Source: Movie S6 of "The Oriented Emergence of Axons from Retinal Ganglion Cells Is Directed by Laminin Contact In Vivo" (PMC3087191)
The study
The authors use time-lapse imaging of zebrafish retinal ganglion cells (RGCs), in dissociated culture and in the living embryo, to ask what sets the place on the cell from which the axon emerges, comparing cell-intrinsic factors with cues from the surroundings.

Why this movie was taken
It is part of the examination of the centrosome, whose role in neuronal polarization is disputed. RGCs were dissociated from ath5:GAP-RFP/Centrin-GFP double transgenic embryos and imaged during polarization in vitro. Magenta is GAP-RFP, driven by ath5, which labels RGCs and shows cell shape; green is Centrin-GFP, expressed ubiquitously, which marks the centrosome. Green over magenta can look white. Two panels, A (left) and B (right), each follow an RGC in culture. The printed clock reads hr:min:s:ms and runs from 0 to about 18 h 10 min over 24 frames, on average about 47 min apart. No scale bar is visible in the frames supplied.

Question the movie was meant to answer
Where is the centrosome within an isolated RGC over time, and how does its position relate to the cell's shape and processes?

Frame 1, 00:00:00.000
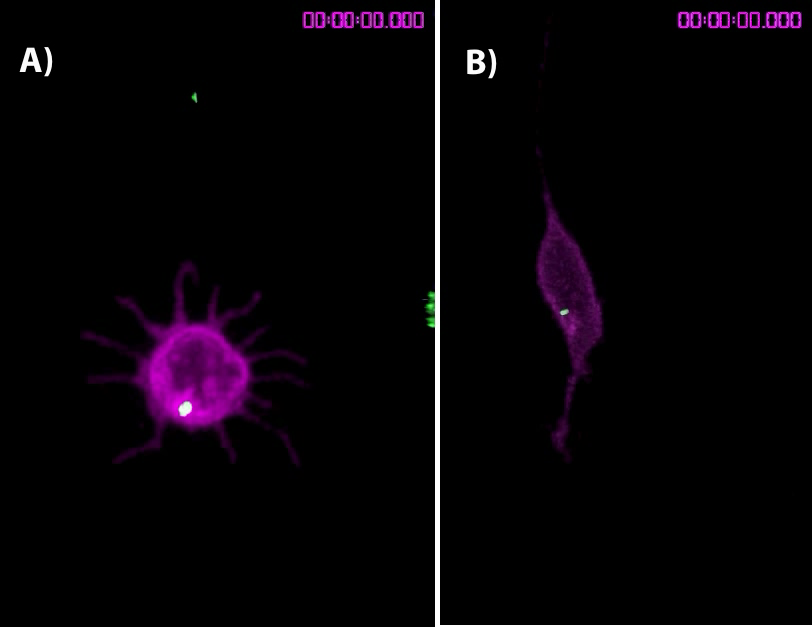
These two retinal ganglion cells (RGCs), taken out of the embryo, must organise an axon without the retina's apical-basal layout. In the neuroepithelium, the RGC axon normally emerges basally, while the centrosome sits at the apical end. The centrosome nucleates microtubules and usually lies near the nucleus and Golgi, so it could direct transport toward one site and select the axon there. Work on other cultured neurons has argued both for and against this. Here Centrin-GFP reports centrosome position and membrane-bound GAP-RFP reports cell shape, so the test is whether the centrosome predicts, follows or ignores the processes.

The RGC in A has no morphological axis yet: about a dozen thin, short processes radiate all around its round soma, and none is clearly dominant. Its centrosome is already off-centre, near the cell edge beside GAP-RFP-rich cytoplasm that may include Golgi membranes; the dimmer region beyond is probably the nucleus. Internal asymmetry therefore exists without an evident axon.

The RGC in B is already bipolar, with a long, very thin process at one pole and a shorter one with a swollen tip at the other. Its centrosome lies within the soma along one side, nearer the shorter process but not at its base. Which process will be the axon cannot be told yet. Centrin-GFP outside the labelled cells probably belongs to RFP-negative cells or debris.

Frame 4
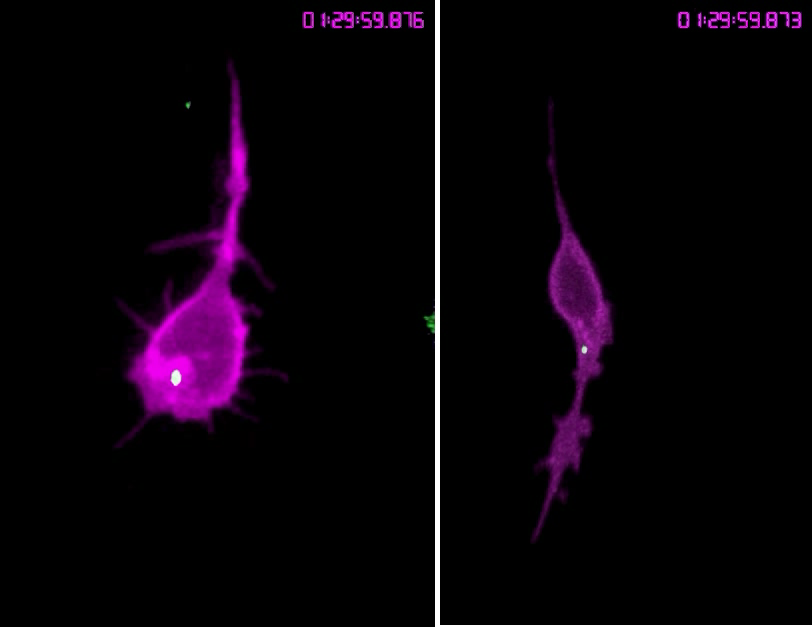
The RGC in A breaks symmetry: after an hour of only remodelling thin processes, it puts out one thick, GAP-RFP-rich process within about 30 minutes, and its soma tapers into the base. This is now the leading axon candidate. The centrosome stays beside the nucleus on roughly the opposite side of the soma, where a ruffled membrane skirt had spread by one hour. So the centrosome did not need to sit at the base for this process to emerge. Probably local actin loosening and entry of non-centrosomal or released microtubules suffice, though an earlier instructive role is not excluded.

The RGC in B moves its soma along its own axis, down toward the lower process by one hour and back by 90 minutes, leaving swellings behind. Both process tips shift the same way, so part of this may be the whole cell slipping on weak adhesions. The upper process, longer at the start, loses its outer part, and by 90 minutes the lower one is the longer. Such a swing fits cultured RGCs in other work, which extend and retract neurites alternately before one elongates (PMC1636330). The centrosome faces the upper process at one hour, then lies at the base of the expanding lower one; nuclear shuttling past it, probably motor-driven, could explain this reversal.

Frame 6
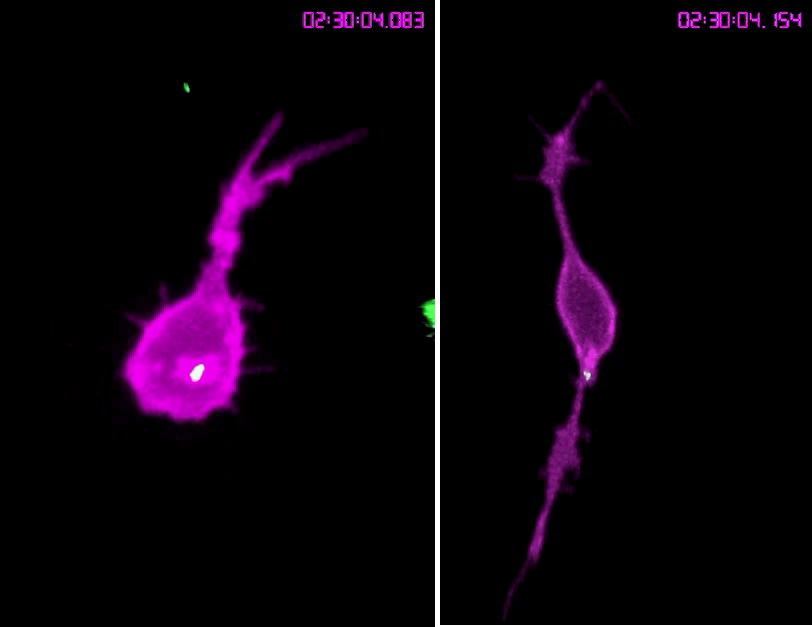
The RGC in A keeps its single leading process but rebuilds its outer part: by two hours the thin distal part has pulled back to a short, thick stump with a splayed tip, and by 2:30 the tip regrows as two prongs on a sturdier shaft. The distal stretch was probably still actin-rich and poorly supported by microtubules, while the persistent shaft may now hold more. The soma's side processes become fewer and shorter. The centrosome drifts across the rear of the soma, with GAP-RFP-rich cytoplasm (possibly Golgi) still around it, but does not approach the process base. Regrowth therefore does not require it there, though microtubules from it could still reach the shaft.

The RGC in B grows at both ends. Its upper process develops a filopodia-bearing swelling, probably a growth cone, and extends despite lying opposite the centrosome; the lower one also lengthens. The centrosome stays at the lower base, moving slightly downward with the soma, so its position does not restrict growth to one pole.

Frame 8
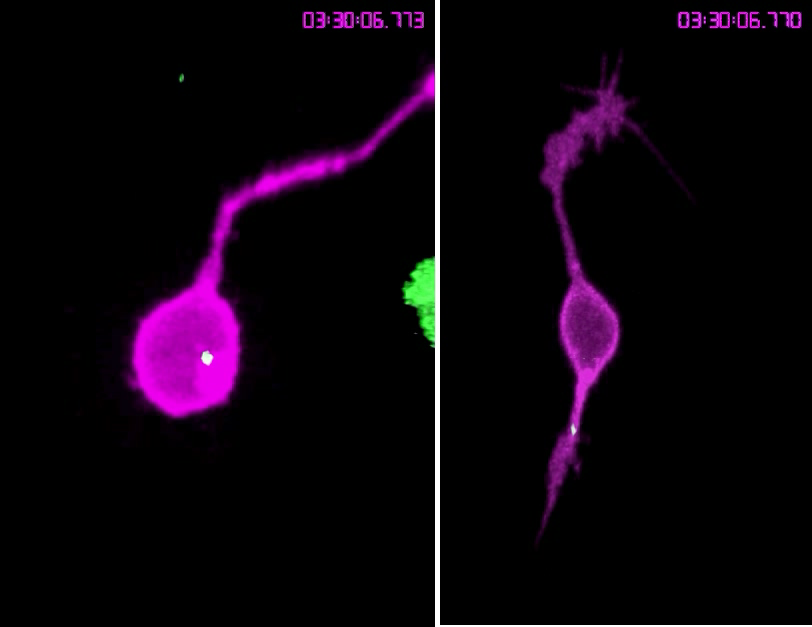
The RGC in A commits its outgrowth to one prong. By three hours the side-pointing prong extends beyond the field while the other shrinks to short spikes, and by 3:30 the shaft is smooth and the soma has rounded and lost nearly all its side processes. Membrane and cytoskeleton are probably being channelled into this axon candidate. Its centrosome crosses to the process base by three hours, then returns to mid-soma beside GAP-RFP-rich cytoplasm by 3:30. This visit follows process emergence by over an hour and is not maintained, so it cannot have chosen the site, though it might briefly assist elongation.

The RGC in B becomes less symmetrical: its upper growth cone enlarges and advances, while the lower process loses its distal tip by three hours. Yet between 3:00 and 3:30 its centrosome leaves the soma and enters this shortened process, with GAP-RFP-rich cytoplasm behind it, while the nucleus shifts only slightly. In zebrafish RGCs in vivo, the centrosome sits at the tip of the retracting apical process while the axon grows from the opposite pole (PMC1636330). The arrangement in B is similar, although here the centrosome moves into the process rather than starting there. Dynein pulling is one possible cause.

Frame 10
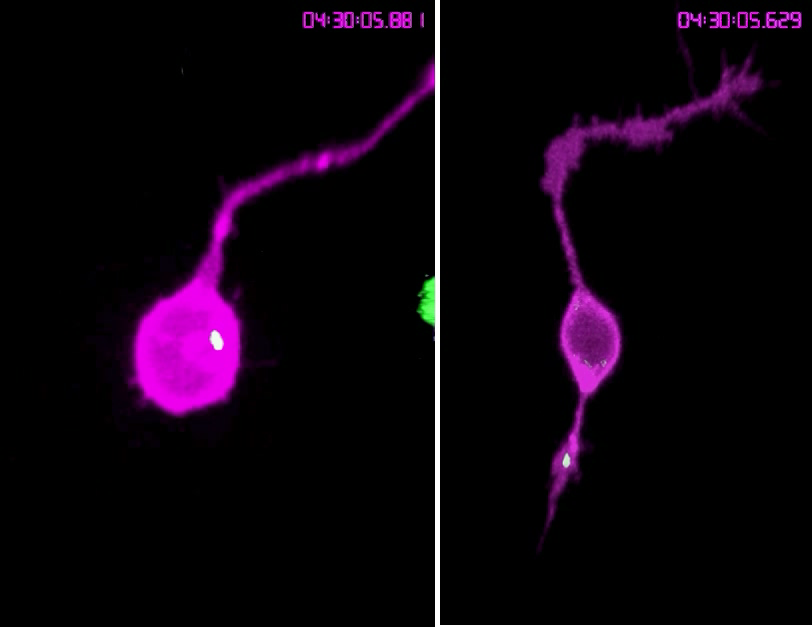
The RGC in B now clearly favours its upper process. The growth cone turns sideways by 4:00 and by 4:30 has advanced to a new filopodia-bearing tip, leaving swellings along a thin shaft, probably as earlier growth cone regions consolidate around microtubules. The centrosome moves the other way, deeper into the lower process and into its swelling, yet that process does not lengthen. Axon-like growth therefore continues at the pole away from the centrosome, probably fed by microtubules and cargo already in the shaft. The soma barely follows and the GAP-RFP-rich cytoplasm stays as a cap at its lower end, so the centrosome moves largely on its own rather than leading the nucleus; what pulls it is unclear.

The RGC in A keeps its axon candidate stable while its centrosome crosses to the opposite side of the soma by 4:00 and returns by 4:30. GAP-RFP-rich patches rearrange too, so nuclear or cytoplasmic rotation may carry it. Maintaining the process evidently needs no fixed centrosome position.

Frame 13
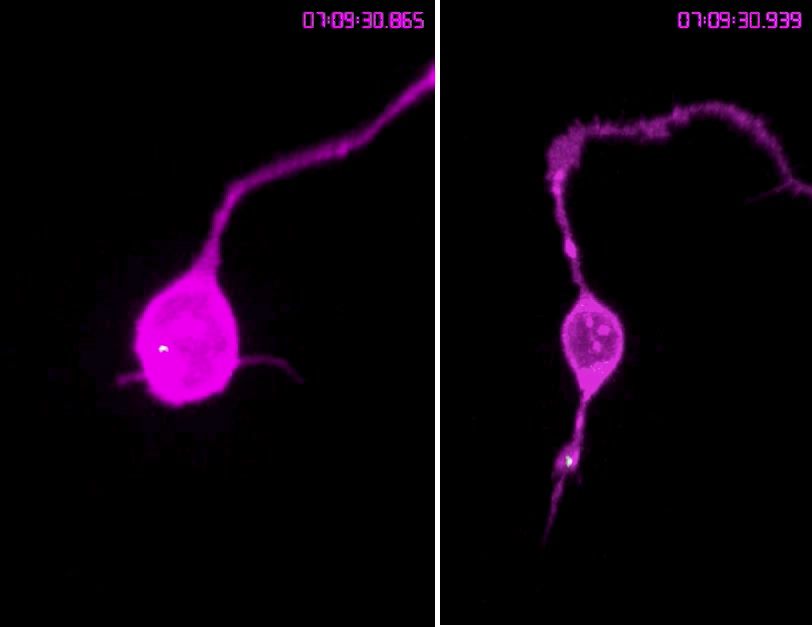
The RGC in A keeps its axon candidate while its centrosome keeps roaming within the soma. Centrin-GFP lies near the soma's centre, only slightly toward the axon, at 5:00. It is in the rear half by 6:09, where it resolves into two spots (probably the two centrioles), and on one flank by 7:09. It does not reach the process base in any of these views, yet the shaft does not visibly change, so the process endures without a centrosome at its root. Thin side processes lengthen from the soma by 7:09 but remain minor, so the existing process stays dominant without suppressing all other protrusion.

The RGC in B elongates its upper process in bursts. The growth cone curves round by 5:00, makes little headway until 6:09 as its splayed tip shrinks, then advances to the field edge by 7:09. Its centrosome steps back toward the soma at 5:00 and returns to the lower swelling, suggesting opposing microtubule forces, while that process stays short. New GAP-RFP-rich swellings in the upper shaft may be membrane in transit; similar bodies in the soma could be endosomes.

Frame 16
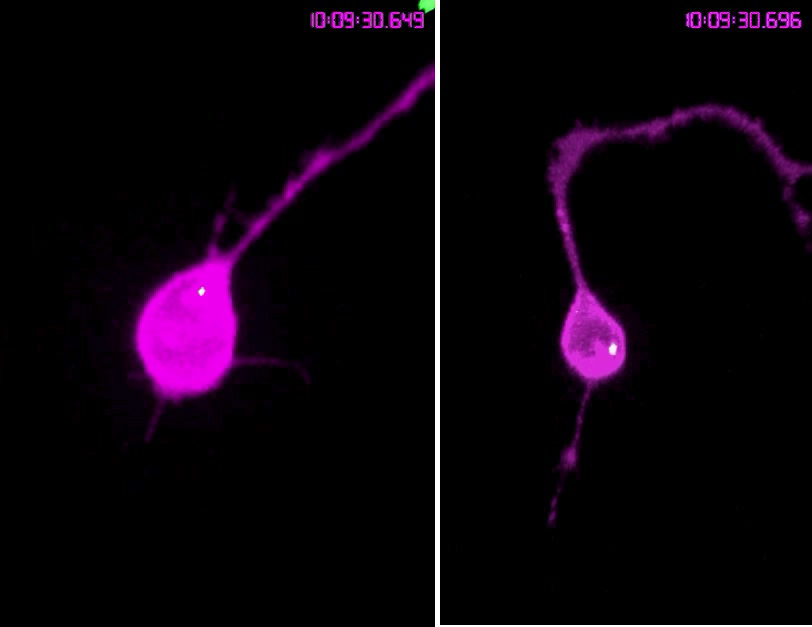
The RGC in B draws its centrosome out of the lower process and back into the soma: Centrin-GFP leaves the swelling by 8:09, nears the soma at 9:09 and sits beside the nucleus by 10:09. Dynein pulling or a return to nuclear tethering could do this. The vacated process then thins to a beaded thread, which fits the loss of microtubules or membrane supply, though its decline began earlier. The upper axon candidate extends past the field edge, sprouting transient filopodia along its shaft at 9:09. It grew with the centrosome at the far pole and persists after its return, so centrosome position dictates neither phase.

The RGC in A straightens its axon candidate between 9:09 and 10:09. The bend disappears and a thin strand remains along its former path, suggesting that tension freed the shaft from an adhesion, leaving a retraction fibre; a new side branch is less likely. The centrosome moves steadily from the flank to the process base, more than eight hours after that process emerged. Side processes still extend and retract without competing.

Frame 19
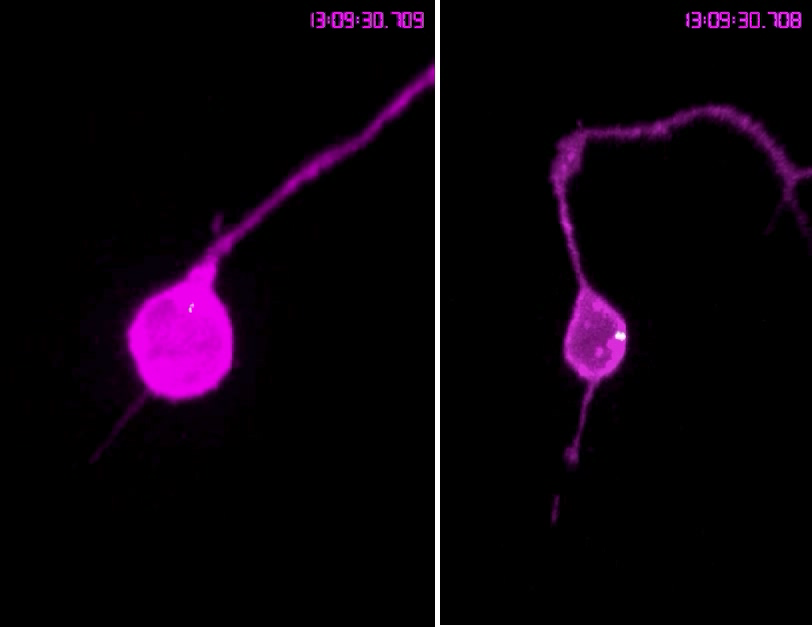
The RGC in A now holds its centrosome on the axon-facing side of the soma at each hourly view, its longest stay there so far. This comes after the axon candidate is established, so it fits a later association or chance better than site selection. Centrin-GFP stretches and then resolves into two spots, probably the two centrioles. The soma draws back slightly, leaving a tapered neck, and the strand beside it shortens, as expected of a retraction fibre. A GAP-RFP-rich swelling lies mid-shaft at 11:09 and another farther out at 12:09; this could be one membrane packet moving outward, but hourly sampling cannot prove it. Long, thin rear protrusions come and go without becoming a second axon.

The RGC in B keeps its centrosome in the soma, where it crosses from one flank to the other and back among GAP-RFP-rich bodies. Its axon candidate holds its course and remodels small branches near the field edge. The lower process loses visible continuity, leaving a stationary distal remnant, either detached or joined by a thread too thin to detect.

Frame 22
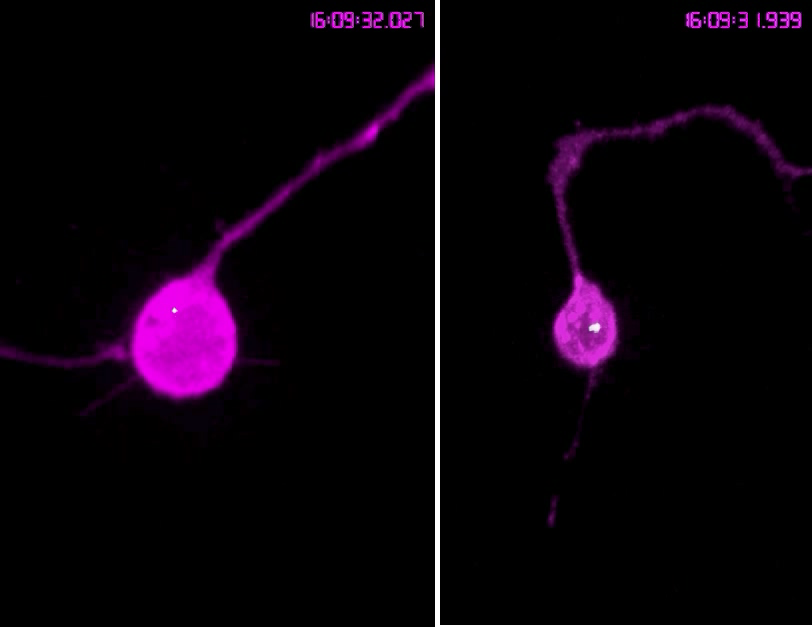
The RGC in A grows a second long process, so the established axon candidate does not suppress other outgrowth as fully as earlier views suggested. By 14:09 thin processes have lengthened at the rear and on one flank. By 15:09 these are reduced, and a process from the opposite flank runs past the field edge and persists at 16:09, perhaps the rear one re-anchored. It could be a dendrite-like neurite, a second axon or a neighbour's process touching the soma. The centrosome stays in the axon-side half, shifting modestly toward this flank, but not to the new base. The original shaft remains intact, with a GAP-RFP-rich swelling that barely moves after 15:09.

The RGC in B brings its centrosome up the flank toward the axon by 14:09; by 16:09 it lies mid-soma, apparently over or under the nucleus. The axon shaft holds its course, but a branch near the field edge fades, probably by retraction. The soma rounds as the lower process dims to a faint beaded thread. The thread still reaches about the same point, so it seems to be losing membrane or calibre rather than pulling back.

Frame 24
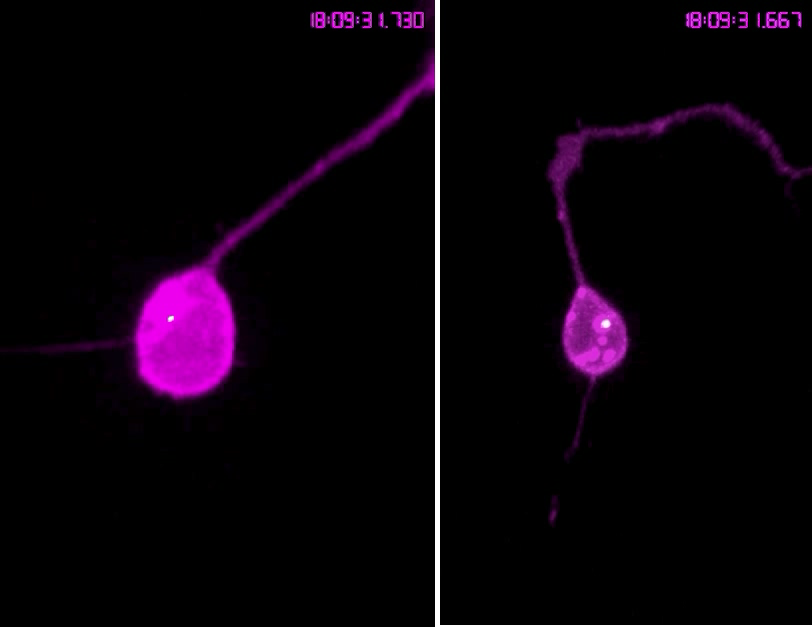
The RGC in A keeps one dominant axon candidate and fails to maintain its competitors. A bent process reaches out from the rear at 17:09 and is gone by 18:09, while the second long process thins to a faint, straight strand. That makes a stable second axon less likely, perhaps because it lacks lasting microtubule support. The bright GAP-RFP-rich swelling is no longer where it was; a weaker one lies farther out along the shaft, perhaps the same membrane moving on. Centrin-GFP is not visible at 17:09, probably out of focus. By 18:09 it is back between the axon-side half and the flank of the waning process, about halfway from the soma's centre to its edge and at neither base.

The RGC in B moves its centrosome to the flank near the axon base by 17:09, then across the soma by 18:09, beside round GAP-RFP-rich bodies that may be endosomes or lysosomes. Its axon barely changes. Its lower thread persists at the same length, so a process can linger long after the centrosome has left it.

Over 18 hours, both centrosomes roam while each axon candidate endures. Axon position here neither requires nor follows a fixed centrosome position, though microtubule contributions were not tested.

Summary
An isolated RGC can build one lasting, axon-like process while its centrosome keeps moving. The RGC in A starts round with many thin processes, puts out one thick process between about 1:00 and 1:30, rebuilds its tip by 2:30 and commits to one prong by 3:30. Local actin remodelling followed by microtubule entry probably drives this, but neither was labelled. Its centrosome, opposite the process at emergence, then roams the soma and lies in the process-facing half in every view from 10:09 in which it is visible. A second long process appears at 15:09 and has thinned by 18:09.

The RGC in B starts bipolar. Its lower process, shorter at first, is the longer from 1:30 to 2:30 and then loses its tip. Its upper process develops a probable growth cone by 2:30 and reaches the field edge by 7:09, while its centrosome enters the opposite process by 3:30 and stays mostly in its swelling until about 7:09. The centrosome returns to the soma by 10:09; the lower process thins to a thread. Each favoured process endures to 18:09.

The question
The movie answers where the centrosome lies clearly for these two cells: its position is variable and does not consistently predict the favoured process. In A it lies opposite that process at 1:30, is in the rear half of the soma at 2:30, on a flank at 7:09 and near the base at 10:09. In B it lies between the nucleus and the lower process at 2:30 and inside that process at 7:09, while the upper process grows; it is in the soma at 13:09 and 18:09. What this means for polarization is answered only partly. B was already bipolar at 0:00, axon identity rests on shape, two cells are few, and centrosome function was not perturbed.

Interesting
First, B's centrosome travels far into a process that does not become dominant, while the soma stays behind (3:30 to 7:09), and rejoins the soma as that process thins. In vivo, the zebrafish RGC centrosome sits at the tip of the retracting apical process, opposite the axon, and nears the nucleus only as retraction finishes (PMC1636330). B may partly replay this without the tissue, or dynein may simply be pulling. The excursion is certain, its cause unknown. Label microtubules, nucleus and an apical marker such as Par3, then inhibit dynein.

Second, B accumulates round GAP-RFP-rich bodies in its soma, visible at 7:09 and beside the centrosome at 18:09. They could be endosomes or lysosomes, or a sign of stress or overexpression. Because they are already in the soma at 7:09 while the centrosome is out in the lower process, gathering at the centrosome does not explain them all. Their presence is clear, their identity a guess. Rab5, Rab7 or LysoTracker labelling, with a viability marker, would test this.

Third, A's process loses its bend between 9:09 and 10:09, whereas B keeps a swollen turn near its 2:30 growth cone site through 18:09. Axonal tension and local adhesion may set shaft shape independently of identity. I am moderately confident for A, less for B. Laser cutting and patterned laminin would test this.

